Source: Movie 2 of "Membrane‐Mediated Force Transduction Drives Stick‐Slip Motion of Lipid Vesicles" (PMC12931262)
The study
The authors enclose one ferromagnetic particle (nominal radius 4 µm) in a giant unilamellar lipid vesicle made by microfluidics, turn it with an external rotating magnetic field (10 mT, 1-10 Hz), and examine how particle, membrane and vesicle affect each other. The system is synthetic; there are no cells. Vesicles rest on a BSA-coated glass substrate.

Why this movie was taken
The text cites it for vesicles whose membrane (DOPC/DPPC/cholesterol) separates into liquid-disordered and liquid-ordered domains, initially two in a Janus arrangement. The file has no descriptive caption, so composition and drive frequency here are inferred or unknown. Single panel that appears to be bright-field, in which no colour marks the domains. The large ring is the vesicle outline; the black disc inside it is the particle. In the sliding mode the rotation axis is parallel to the substrate. Printed clock 154.8 to 399.8 s, about 1 s per frame. Scale bar 25 µm.

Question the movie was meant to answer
What path does the driven particle follow inside a vesicle with two coexisting membrane phases?

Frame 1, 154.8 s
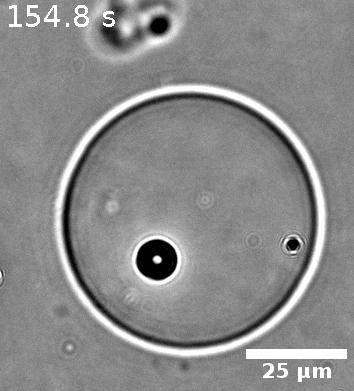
This is a minimal synthetic system: one ferromagnetic sphere sealed in a water-filled lipid vesicle resting on BSA-coated glass. The rotating field exerts a torque on the particle's magnetic moment, so the particle should spin, in the sliding mode about an axis parallel to the glass. Two routes could turn spin into travel: friction through the thin water film against the nearby membrane, or a circulation of lumen and membrane, stirred by the spin, that carries the particle round. Because a bilayer is a two-dimensional fluid, it yields and flows under shear. Liquid-ordered membrane is generally more viscous than liquid-disordered membrane, and line tension keeps their boundary short, so the experiment asks whether coexisting phases shape the particle's path.

The vesicle is now intact, about 65 µm across, with a smooth circular outline and no visible bulge or tether. The particle sits about 13 µm from its centre and appears as a sharp disc with a bright centre. In the study's companion bright-field recording (Supplemental Movie 1), a particle resting on the vesicle floor before the drive looks dark and blurred, without a bright centre. This one is therefore probably high in the vesicle, near its roof, where a settling particle would not stay undriven. One frame cannot show spin or travel. The domains have no contrast here, so which phase lies beside the particle is unknown, as is the small dark body near the rim.

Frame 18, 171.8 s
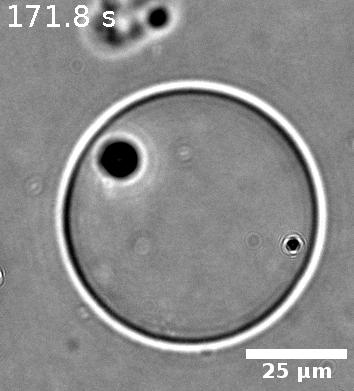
The driven particle sweeps across the upper half of the vesicle and approaches the equator on the far side. It passes about 9 µm to one side of the vesicle's centre, then curves outward to 22 µm, while apparent travel falls from about 2.7 to 0.3 µm/s and its bright centre fades away. Both changes fit a loss of height: as the roof slopes down toward the side, motion turns vertical, and gravity should help a dense particle sink. A particle still touching the membrane at the equator would lie about 27 µm from the centre, so this one has probably dropped away from the roof. A phase boundary could also bend or slow the path, but no domains are visible.

A faint body within the outline drifts about 12 µm the same way, so water or membrane in the upper half may be moving with the particle. The vesicle shifts only about 1 µm; the cluster outside also moves, so background drift may contribute. The dark body near the rim stays put as the vesicle shifts, so it lies on the glass and isn't a membrane tracer.

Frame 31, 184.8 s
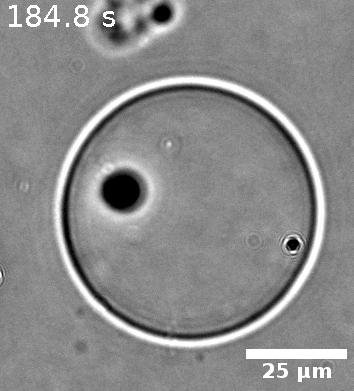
The particle passes into the lower half of the vesicle and reverses its direction of travel. Relative to the vesicle it travels about 9 µm, its offset from the centre falling from 22 to about 17.5 µm while it circles roughly 20° around the wall, and travel speeds up from about 0.3 to 1.1 µm/s. Its bright centre is gone and its halo broadens as it comes inward, whereas moving back along the roof should have sharpened it; the dark, diffuse disc now resembles the floor-resting particle of the companion recording. Gravity alone should pull it straight toward the lowest point, so a sideways drive must persist. A spin of fixed direction could supply it, because the circulation it stirs should run opposite ways in the two halves.

A small speck vanishes behind the particle's leading side and one reappears behind it, and the faint body in the interior moves about 4 µm toward the wall and sharpens. Both keep the heading that material had while the particle was above. The simplest reading is that flow in the upper half continues over the particle's back, although membrane sheared backward beneath it could look similar.

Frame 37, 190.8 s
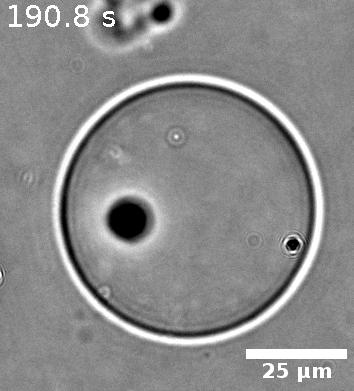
The particle keeps driving through the lower half of the vesicle and gathers speed. It covers about 8 µm relative to the vesicle while travel rises from about 1.1 to 1.6 µm/s, circling roughly 27° as its offset eases from 17.5 to 15 µm. Because the path is nearly a straight chord, this small fall needs little gravitational sliding. Its disc stays dark and diffuse, as expected if it now runs close to the lower wall.

The speck left behind recedes about 4 µm relative to the vesicle, opposite to the particle's travel. Its separation rules out debris stuck to the particle and favours material carried by membrane or nearby fluid. Another speck emerges from the rim ahead and edges toward the particle. They could be membrane thrown backward under the particle, or membrane and lumen of the upper half flowing the other way above it; this interval cannot separate the two. The vesicle shifts about 0.7 µm backward, but debris outside moves broadly that way too, so recoil is uncertain. The interior body jitters in position and focus. Nothing reveals which phase is flowing.

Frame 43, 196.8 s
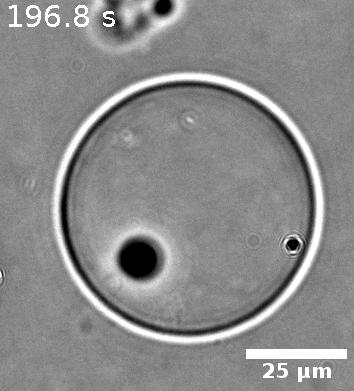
The particle passes its closest approach to the vesicle's centre and begins to climb the lower wall. Relative to the vesicle it covers about 10 µm, circling roughly 36° while its offset grows from 15 to 17.5 µm. Travel keeps rising, from about 1.6 to 2.0 µm/s, so at this modest slope the drive exceeds gravity's pull back.

Specks on both sides of the particle move the other way over a wide area. The one ahead comes about 3 µm inward from the rim to the particle's edge, the one behind recedes about 5 µm, and the faint interior body moves 4-5 µm nearly parallel to both. A shared direction over tens of micrometres suggests a vesicle-wide circulation, not local shear at the contact. If the specks lie in the upper half, the particle may simply ride the lower, opposite branch of that circulation; if they lie below, it runs against its own membrane. Their height isn't resolved here. The phases remain invisible, and no abrupt turn or speed change suggests a boundary crossing.

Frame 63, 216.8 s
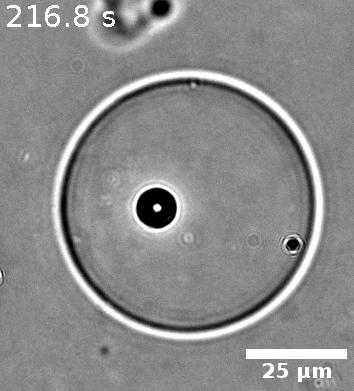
The particle rounds the vesicle's equator and probably passes from the lower half into the upper. It moves out until it meets the rim, about 25 µm off-centre at 203.8-206.8 s, then heads inward on a new line, reaching 8 µm. Its diffuse shadow becomes a sharp disc with a bright centre, the opposite of the look of a particle resting on a vesicle floor, and a simple rebound would have restored the earlier blur. Apparent travel drops from about 2.1 to 0.2 µm/s, then recovers to 2.8, as expected if steady motion turns vertical at the rim. Near-contact there fits a particle lifted along the side wall, where gravity pulls along the wall but not off it.

A speck emerges from the rim and follows 10-12 µm behind, keeping pace. Specks that opposed the particle below therefore share its heading now that it is above, which suggests that they belong to the upper half and that the particle moves with the circulation in both halves. Other specks reach the rim, one then doubling back, consistent with material passing between halves. The phases remain unseen.

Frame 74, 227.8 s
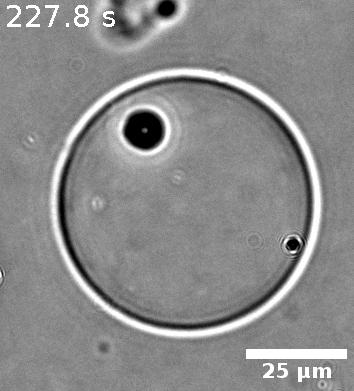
The particle runs outward under the roof from near the vesicle's centre and is probably sinking toward the equator. Its offset grows from about 8 to 20.5 µm while apparent travel falls smoothly from 2.8 to about 0.4 µm/s. Its sharp disc and bright centre give way to a broader halo sooner than they should at these offsets: compared with the inward run under the roof, the same offset now comes with a dimmer centre, as if the particle lies several micrometres below the wall. Gravity acting on a dense particle would do this, because it pulls a body off a roof but presses it onto a floor. Weaker drive could add to the slowing. The gradual decline gives no sign of a phase boundary.

Material around the particle moves the same way. The speck behind follows for about 15 µm but drops from 10-11 to 14 µm back, and another moves inward from the rim for about 10 µm on a similar heading. This co-flow fits membrane or luminal fluid of the upper half circulating with the particle, although their heights aren't measured.

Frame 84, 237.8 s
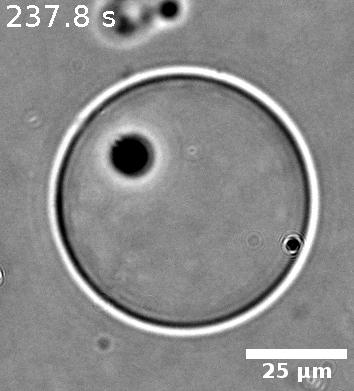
The particle turns back short of the rim and drops into the lower half of the vesicle, probably through the lumen. Relative to the vesicle it travels about 7 µm, its offset falling from 20.5 to 17.5 µm while it circles some 19°; apparent speed recovers from about 0.4 to 1.3 µm/s. Its bright centre disappears and its halo broadens even as it moves inward, whereas the vesicle outline stays sharp. Sliding back along the roof should reverse the defocus, and a wall-hugging crossing should reach about 27 µm, so it has left the wall. By the end its blur is nearly what a particle near the lower wall shows at this offset, so the fall took about 8-10 s.

The specks keep their earlier heading and now oppose the particle: one moves about 7 µm, while another covers roughly 12 µm to meet its flank. A flow that stays the same while the particle changes halves is what a steady circulation in the upper half would give. The phases stay unseen.

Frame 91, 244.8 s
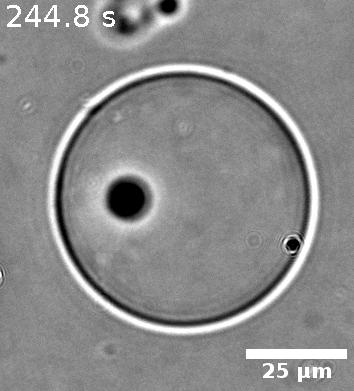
The particle is again on a near-straight chord through the lower half, and the system appears to have returned to its 184.8-196.8 s state. It covers about 11 µm relative to the vesicle at 1.4-1.7 µm/s, circling roughly 40° as its offset falls from 17.5 to 14 µm. Its broad halo and the opposing specks recur together, whereas the bright centre came with co-moving specks. This supports a particle that alternates between vesicle halves with unchanged spin, in a loop of probably 55 s. Its halo barely changes, as expected if it has already reached the lower wall.

The speck met at the particle's flank leaves from its trailing side at about 0.8 µm/s, so it wasn't captured. A second, passing some 15 µm to the side, also moves about 6 µm backward, speeding up late. The opposing flow is therefore broad, and most simply belongs to the upper half, passing over the particle. The steady chord gives no sign of a phase boundary.

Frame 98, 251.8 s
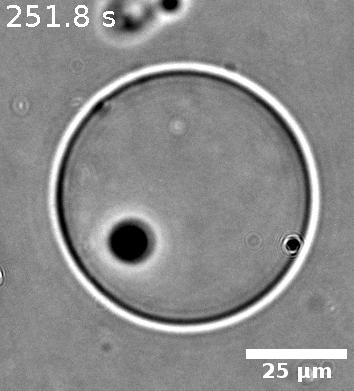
The particle passes its closest approach to the vesicle's centre and starts outward, matching its 196.8 s state about 55 s later and strengthening the case for a repeating loop. Relative to the vesicle it covers about 11 µm on a nearly straight chord, circling roughly 40° as its offset grows from 14 to 17 µm. Apparent travel holds near 1.6 µm/s, then eases to about 1.3. If the particle hugs the wall, steeper tilt explains most of that slowing, so neither gravity nor slip need have changed; its halo stays broad.

Backward flow persists: the speck left behind recedes another 3 µm, a fainter one ahead edges toward the particle's flank, and one further back reaches the rim. That last speck probably enters the other half of the vesicle, as tank-treading membrane should, though luminal circulation could carry it too. This chord runs 1-2 µm nearer the centre than the earlier one, so the loop may not close exactly. Nothing marks a phase boundary.

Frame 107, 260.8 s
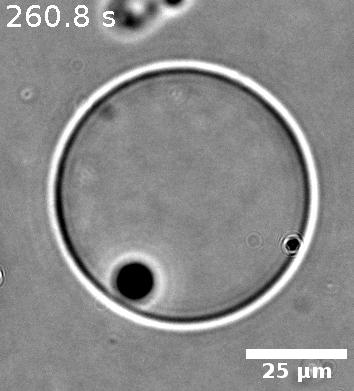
The driven particle carries its translation up toward the vesicle's equator for a second time, about 55 s after it first met the rim, so a repeating orbit is now well supported. Relative to the vesicle it covers about 10 µm, its offset growing from 17 to 24 µm, while apparent speed falls from roughly 1.5 to 0.7 µm/s. On a wall-hugging path much of this is motion turning vertical, though some real slowing can't be excluded. Its halo tightens as it nears the sharply focused equatorial outline, as expected if its height approaches the equator; crossing itself isn't yet visible.

Circulation persists: a speck far behind moves about 8 µm back toward the opposite rim, while another there heads about 3 µm inward and blurs, suggesting passage into the other half. The faint speck near the side wall barely moves, so it is probably near the tank-treading axis, where membrane should be nearly still. The second orbit resembles the first, favouring drive geometry over phase boundaries in setting the path, although the domains remain unseen.

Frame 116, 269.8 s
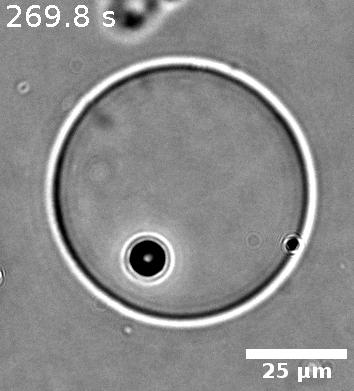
The particle crosses the vesicle's equator from the lower into the upper half, completing a second turn of its orbit. Its offset peaks at about 25 µm at 262.8 s, close to the first rim encounter plus 58 s, then falls to 18.5 µm. Apparent speed dips to about 0.3 µm/s and recovers to 1.5, as expected when motion briefly turns vertical. Around that turn its bright centre appears and strengthens and its halo sharpens into a ring, whereas a rebound should restore the earlier defocus. As before, this side brings it almost to the rim, consistent with a climb close to the side wall.

A sharp speck on the far side continues about 4 µm toward the rim before fading, while a dark blurred body nearby moves about 3 µm inward from the rim. Bright specks have run the way the particle travels above, and this dark blur now runs the way it travels below. That fits one circulation, opposite in the two halves, with the particle carried round in the same sense, though luminal and membrane flow can't be told apart. The domains remain unseen, but the repeated crossing favours drive geometry over phase boundaries.

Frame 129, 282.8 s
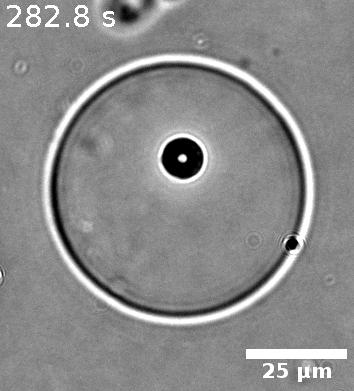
The particle sweeps under the roof of the vesicle and across its top, probably still close to the wall at first. It travels about 26 µm relative to the vesicle, its offset falling from 18.5 to about 2 µm near 279 s, then growing to 8 µm. Apparent speed rises from about 1.6 to 2.1 µm/s, then eases to 1.8; wall tilt alone explains most of this, so surface speed is probably near-constant. Its bright centre strengthens early, then holds, as expected where the roof flattens toward its pole.

Two bodies on one flank pass each other: a faint ring advances about 7 µm with the particle while a dark blur retreats about 6 µm. That supports opposed flow at different heights, the ring above and the blur below. However, specks outside the vesicle also enter and leave its outline, so some tracers may be in entrained external water.

The loop repeats but does not retrace itself: this pass runs almost through the pole, against about 8 µm to the side on the previous one, and is slower at the top (2.1 against 2.8 µm/s). Weaker drive, greater slip, a small turn of the spin axis or unseen phases could explain this.

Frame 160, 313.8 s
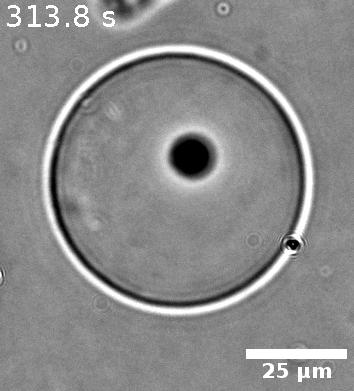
The particle sinks from the upper to the lower half of the vesicle, this time cutting far through the lumen. It moves outward from 8 to 18 µm off-centre, almost stops at about 295-298 s, then returns to 7 µm at 0.7-1.1 µm/s. A particle touching the wall would reach about 27 µm at the equator. Its bright centre fades before the turn and its halo keeps broadening on the way back, so nearly the same offset now corresponds to a lower height. The blur is still weaker than floor-hugging passes show at these offsets, so it probably remains above the lower wall for most of the return. Free of the wall and slow, it may be settling under gravity as the flow carries it inward.

The return meets counterflow again: a bright speck on one flank moves about 14 µm against the particle, while a dark blur drifts the particle's way, as the upper and lower branches of one circulation should. The vesicle creeps 2 µm past debris fixed on the glass, and floating debris moves too.

Successive turns on this side lie at roughly 22, 21 and 18 µm, so the particle leaves the roof earlier as its passes slow; the domains remain unseen.

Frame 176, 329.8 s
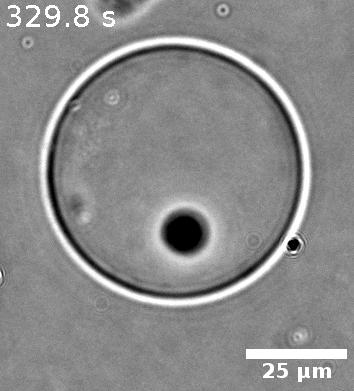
The particle regains speed as it crosses the lower half of the vesicle, probably because it comes back down to the wall. It travels about 21 µm on a nearly straight line, passing some 3 µm from the centre near 320 s and reaching 15 µm off-centre. Its speed holds near 1 µm/s, then climbs to about 1.9 on the outward leg, where wall tilt should make it appear slower. The acceleration is therefore real. Its blur had been too weak for a particle on the floor and reaches floor-like values near the pole, shortly before it speeds up, so regained wall contact is the likeliest cause. Passage onto more viscous membrane could also help, but the rise is gradual and no boundary is visible.

The specks clustered on one flank shift only about 2-4 µm, consistent with membrane near the axis of the circulation, though weaker flow is possible. The vesicle drifts about 2 µm opposite to the particle, faster than while the particle was above; floating debris also moves, so the link to the drive is suggestive only.

This central pass follows its earlier counterparts by roughly 54 and then 75 s, on a line much nearer the pole. The orbit has slowed and shifted, but the slow return was not a steady decline.

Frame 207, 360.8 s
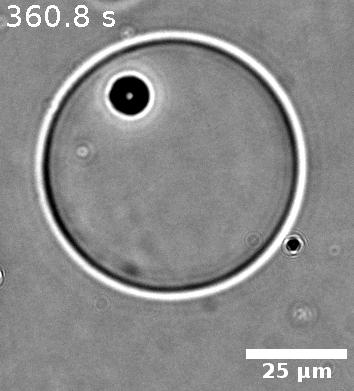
The particle climbs over the equator again and runs under the roof, still driven by its spin. It reaches about 24.6 µm off-centre near 337 s, turns, passes some 10 µm from the centre and is now 20 µm out on the opposite side. Its bright centre appears at the turn, strengthens toward mid-crossing and shrinks on the way out, so its height probably follows the wall inward. On the way out the centre dims at smaller offsets than it had brightened, so the particle is probably dropping away from the roof. Speed rises to about 2.5 µm/s, then falls to 0.8, as its motion turns downward.

Opposed circulation persists: a dark blur moves about 21 µm against the particle, slowing near the rim, while a ring advances some 15 µm with it. This blur entered from the far rim and has now crossed most of the vesicle along one flank, always the way the particle moves below, so the lower half does flow with the particle's lower passes.

The vesicle keeps drifting the same way, 2 µm, though the particle has reversed. A steady spin would roll the vesicle one way whichever half the particle is in, so this doesn't argue against propulsion; ambient flow is also possible. Equator crossings on this side are spaced about 58, then 74 s, yet the crossing itself is fast again. No domain boundary is visible.

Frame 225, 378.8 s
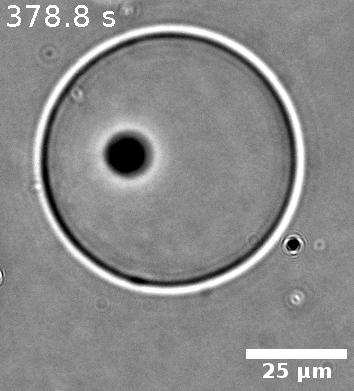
The particle drops into the lower half of the vesicle again, tracing what looks like a vertical loop with a nearly steady horizontal spin axis. It slows to about 0.2 µm/s, turns near 21 µm off-centre at 363-367 s, then speeds up to 1.9 µm/s on a return line within about 1 µm of its outward one. Its bright centre vanishes at the turn and its halo keeps broadening, so it returns at a lower height. It still turns short of the roughly 27 µm that wall contact requires, so it cuts the corner through the lumen, as expected if gravity pulls it off the roof. This descent is quicker than the one near 300 s: its blur already matches that of the lower wall about 10 s after the turn.

A bright speck on one flank pauses, then runs about 13 µm against the returning particle, stalling near the rim. The dark blur on the far side merges with the rim about 115 s after it left the opposite one, the time this flank's lower membrane or fluid takes to travel half-way round. Both fit one circulation with opposite branches above and below. With domains invisible, nothing ties the turn to a phase boundary.

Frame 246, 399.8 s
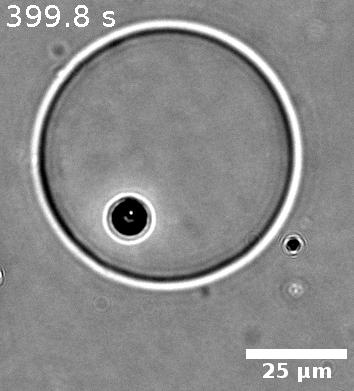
The particle climbs into the upper half once more and is then abruptly arrested. It runs outward along the lower wall at 2.0-2.4 µm/s with no slowing as the wall should steepen, so either surface speed rises to about 3 µm/s or the particle cuts slightly inward through the lumen. Its edge meets the rim about 25 µm off-centre near 390-393 s, where its halo tightens and its bright centre returns. It then retraces nearly the same line inward and accelerates to about 2.3 µm/s, as a steady horizontal spin axis predicts.

Between 397.8 and 398.8 s the travel stops: about 1.9-2.3 µm per second becomes 0.3, with a slight drift back outward. In the same second the round central spot, symmetric on every earlier upper passage, is replaced by a small off-centre spot and a curved mark. Spin probably blurred such surface detail into a symmetric spot, so the rotation itself has most likely stopped or changed axis; the field being switched off is the simplest cause, but the movie doesn't report it. That travel dies within about a second shows that it depends on continuing rotation, with negligible inertia.

Crossings on this side came 58, 74 and about 54 s apart, so the loop recurred without steady decline until the arrest. The path is clear, but invisible domains leave any phase effect untested.

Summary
A rotating field drives the enclosed ferromagnetic particle, and from 154.8 s to about 398 s the particle shuttles across the vesicle at up to about 2.8 µm/s. Its focus differs between outward and return legs, so the simplest reading is a near-vertical loop through both halves of the vesicle. In a companion recording a particle resting on the vesicle floor is dark and blurred, so dark legs here are probably low and legs with a bright centre high. It climbs from the lower to the upper half close to the rim near 205, 263, 337 and 391 s, every 54-74 s. On the opposite side it turns near 172, 230, 297 and 365 s, short of the wall, and drops back. Most bright specks run the way the particle travels above, and the clearest dark blur runs the way it travels below, taking about 115 s to cross the vesicle. Spin therefore seems to stir one circulation, with the particle carried round in the same sense. The vesicle stays round and intact and drifts about 17 µm, at roughly 0.08 µm/s while the particle is low and 0.05 while it is high, past debris fixed on the glass. The drive may roll it along, as enclosed rotating magnetic clusters roll oil droplets [PMC12407311], but floating debris also moves, so ambient flow isn't excluded. At 398-399 s the particle stops within a second.

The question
The movie answers this partly. The particle follows a recurring but imperfect loop. Its projection is a back-and-forth sweep whose closest approach to the centre ranges from about 15 µm (near 191 s) to 2-3 µm (near 279 and 320 s). The frames near 205, 263, 337 and 391 s show the rim turns; 313.8 and 378.8 s show returns at lower height. Height is inferred from defocus, so the vertical part is probable, not measured. The movie doesn't show what two coexisting phases do to this path. The domains are invisible, their composition here is inferred, and no single-phase vesicle is identified for comparison. No abrupt turn marks a boundary, but that doesn't exclude an influence.

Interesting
1. The loop is lopsided: the particle climbs within reach of the rim on one side but turns at 18-22 µm on the other, where wall contact needs about 27 µm. Gravity pulling it off the roof would do this, and its defocus shows it below the roof before each such turn. In the companion recording a loop of about 8 s turned at nearly equal distances on both sides, as expected if faster passes leave less time to sink. The asymmetry is clear; the cause is likely but not proven. Fast z-imaging and density-matched solutions would test it.

2. The particle may travel opposite to ordinary rolling. In the companion recording a free particle on the glass moved one way while the enclosed one, when low, moved the other. Strong confinement can reverse a rolling sphere [PMC9586970], and here a circulating lumen and fluid membrane could carry it. I am moderately confident, because spin direction isn't visible and specks in lumen or outside water could mislead. Tracking lipid-anchored beads beside luminal beads would separate membrane from fluid flow.

3. Loops vary in line and duration. The slowest return (near 300-320 s) is one in which the particle stays above the lower wall, and it speeds up once it reaches it, so wall distance explains part of this. Patches of different membrane viscosity could add to it; in the study's fluorescence recordings domain outlines turn and stretch into bands, so the particle might meet a changing pattern. Confidence in a phase effect is low. Tracking with a domain-selective dye, then repeating above the mixing temperature, would test it.

